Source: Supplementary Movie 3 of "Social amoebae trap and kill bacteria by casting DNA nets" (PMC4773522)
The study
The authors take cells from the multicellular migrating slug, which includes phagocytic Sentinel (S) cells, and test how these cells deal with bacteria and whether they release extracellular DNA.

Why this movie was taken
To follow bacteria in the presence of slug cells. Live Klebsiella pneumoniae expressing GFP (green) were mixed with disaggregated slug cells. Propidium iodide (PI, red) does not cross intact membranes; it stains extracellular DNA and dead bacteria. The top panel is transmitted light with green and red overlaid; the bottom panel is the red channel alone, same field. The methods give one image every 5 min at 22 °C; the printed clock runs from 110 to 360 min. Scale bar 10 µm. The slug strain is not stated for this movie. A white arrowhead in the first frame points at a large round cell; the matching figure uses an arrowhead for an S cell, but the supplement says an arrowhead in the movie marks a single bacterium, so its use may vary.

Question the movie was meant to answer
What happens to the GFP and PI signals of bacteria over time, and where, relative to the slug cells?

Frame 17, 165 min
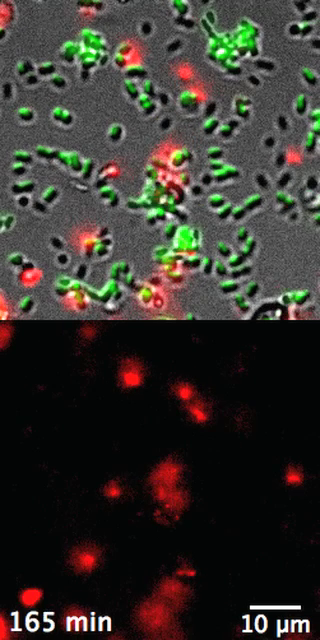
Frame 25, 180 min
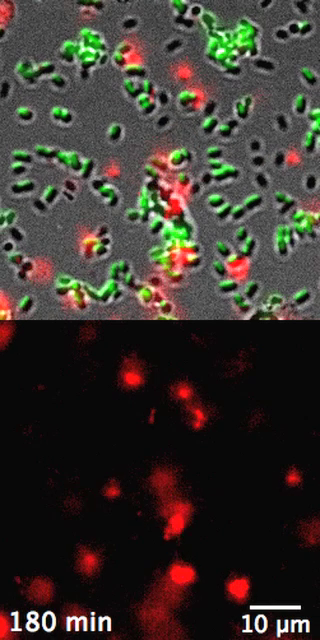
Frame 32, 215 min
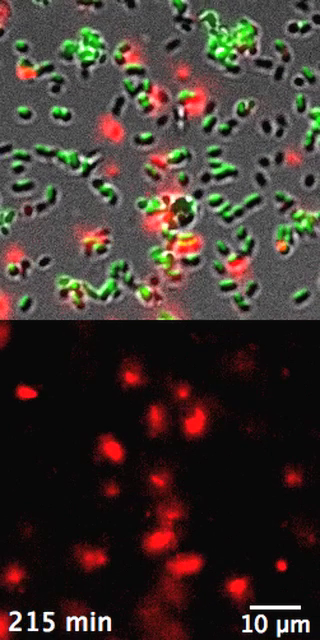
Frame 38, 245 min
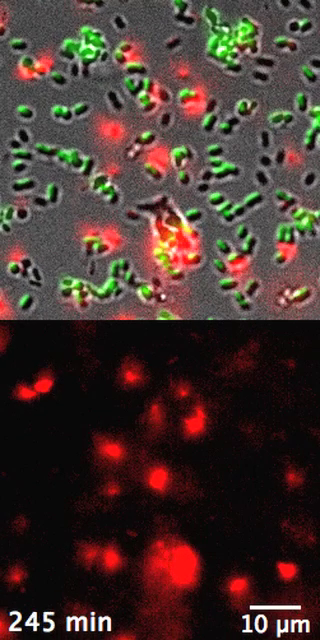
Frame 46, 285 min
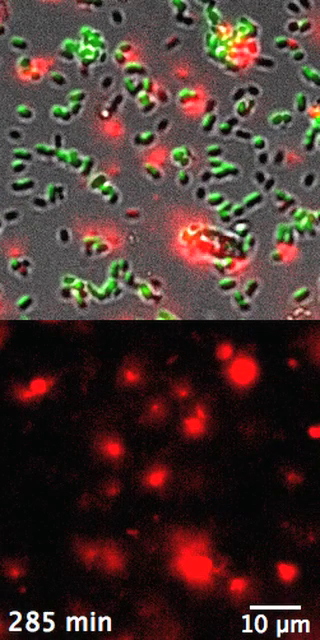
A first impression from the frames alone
GFP fades before bright PI entry, which is the wrong order for a simple envelope pore. Seen: this rod dims in GFP over about 190-200 min, shows faint PI at 200 and a bright, swollen PI body at 205. Established: PI is far smaller than GFP, so a gradually widening hole should admit PI before GFP escapes. Inference: the early GFP loss may not be leakage. The cytoplasm may first acidify or depolarise and quench GFP, or GFP may be degraded, with rupture following. That would place a killing step before lysis and make GFP dimming an early sign of death. The 5 min interval, focus drift and a single clear case limit confidence.

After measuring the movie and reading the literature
One dying bacterium dims before it bursts
One arrowed bacterium, the only one of nine measurable cases, loses most of its green signal over about ten minutes before its DNA lights up bright red, but weak red appears as the green starts to crash, and the paper already plots this same trace.

Two things limit this finding. The test of mechanism cannot be run: the movie has one GFP colour, 5 min steps and a clipped red channel. The test of generality came out against a rule: of nine usable PI-onset sites, only the arrowed rod had lost more than 40% of its GFP one frame before onset; the other eight kept 70-128%. Crowding means these are sites, not proven single cells.

Within that one rod the observation is real. GFP falls to a third between 190 and 200 min while the rod keeps its place, dark area and local sharpness; at 205 GFP is gone and a bright red body wider than the rod appears. Thirty-three other green spots keep 94-109% over the same ten minutes, so focus, bleaching and lamp changes do not explain it.

The phrase 'wrong order' is not secure. Red at the rod in the overlay exceeds every one of 168 control spot-frames from 190, before the steep GFP fall. The red-only panel is less decisive: 2 of 168 control spot-frames match its 190 value and 6 its 195 value, and this same rod was as red at 140-150 without dying. By 200 both panels agree. Thus weak PI probably enters with or before the GFP crash, and what is late is the large PI signal. I infer, without a test, that the late jump is bursting and DNA spillage.

A partial leak followed by rupture fits at about 0.5. Quenching or breakdown of GFP in a closed cell remains possible at about 0.25, because PI at 200 is at most about 5% of its saturated end value while two thirds of GFP is gone. What is supported is only that, in this cell, GFP loss precedes bulk lysis.

The authors plotted this bacterium. Supplementary Fig. 2 shows GFP declining from 120 min, crashing just after 190, and PI jumping only after about 203, with a small earlier creep. Fig. 2b, the legend and the text describe sudden GFP loss and PI gain without noting the order. The nearest outside work, on Pseudomonas lysed outside Dictyostelium cells, reports GFP extinction concomitant with lysis. Related work uses GFP extinction as the sign of death in phagosomes. The two other movies opened have no GFP bacteria with PI.

Verdict: real, seen once in nine sites, already plotted in the source, cause untested, low novelty. Imaging at seconds with a pH-insensitive protein and unclipped PI would decide.

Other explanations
(1) Quenching of GFP by acidification or depolarisation, or GFP breakdown, before any hole: for, shape kept and very weak PI; against, overlay red rises from 190; no test possible here; about 0.25. (2) Focus drift or tilt: against, controls, local sharpness, area and axes unchanged; about 0.05. (3) Bleaching or a lamp step: against, 33 controls keep 94-109%; may share in the slow earlier decline (rod ratio 0.73 over 125-190; 16 controls median 0.91, range 0.67-1.15); about 0.02 for the sharp fall. (4) Clipped display and 5 min sampling exaggerate the lag of PI: contributes at about 0.5, but cannot create the GFP fall. (5) Remaining weight: some other or mixed cause. A general order of events is not supported: at the other 8 usable sites GFP was 0.70-1.28 of baseline in the frame before PI onset; at a less stationary site, y64 x43, PI rose 14 to 30 to 40 with GFP still at 0.95 and 0.91.

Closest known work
Nearest outside the source: PMC13695109 (opened by passage): D. discoideum lyses uningested P. aeruginosa after contact, via AplA- and NoxA-dependent killing; 'GFP-extinction is concomitant with bacterial lysis', imaged every 30 s. Same: amoeba killing outside the cell read by GFP loss. Different: bacterium, amoeba stage, and no PI order in the passages read. Source PMC4773522 (opened by passage, figures seen): same rod, trace plotted, order not discussed. PMC8545105 (opened by passage): GFP extinction as proxy for K. pneumoniae death in phagosomes; permeabilisation not measured. PMC7886984 (opened by passage): same proxy. PMC4243816 (opened by passage): eGFP/PI viability assay in E. coli; no order found. PMC12852941 (opened by passage): complement pores and Sytox in E. coli; cites cecropin A leakage of periplasmic GFP. PMC13628624 (opened by passage): single-cell PI timing only. PMC6297387 (not opened, abstract opening seen): pHluorin senses bacteriocin damage in Listeria. Left as new: only the explicit remark on order in one rod, whose cause is untested.

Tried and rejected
Focus, bleaching and lamp change: rejected. Held frames: outside the event. Generality: tested and not found. Of 11 fairly stationary sites, a fixed small aperture showed two unusable, with little or no GFP at the point measured (y57 x239, baseline 2; y196 x277, baseline 20), leaving 9. An onset at y299 x21 was dropped because its footprint never became clearly PI-positive. Footprints can include neighbouring rods, so 9 is a count of sites, not of proven single cells. Sites y101 x190 and y257 x16 looked GFP-first but are clusters, move, or show red during the fade. A search for abrupt GFP loss without PI mostly found amoeba visits or displaced bacteria. Bleed-through of green into red: correlation in controls 0.13 and 0.11, too weak to explain the rise. Literature searches found no paper on GFP-before-PI order here; they cover titles and abstracts only.

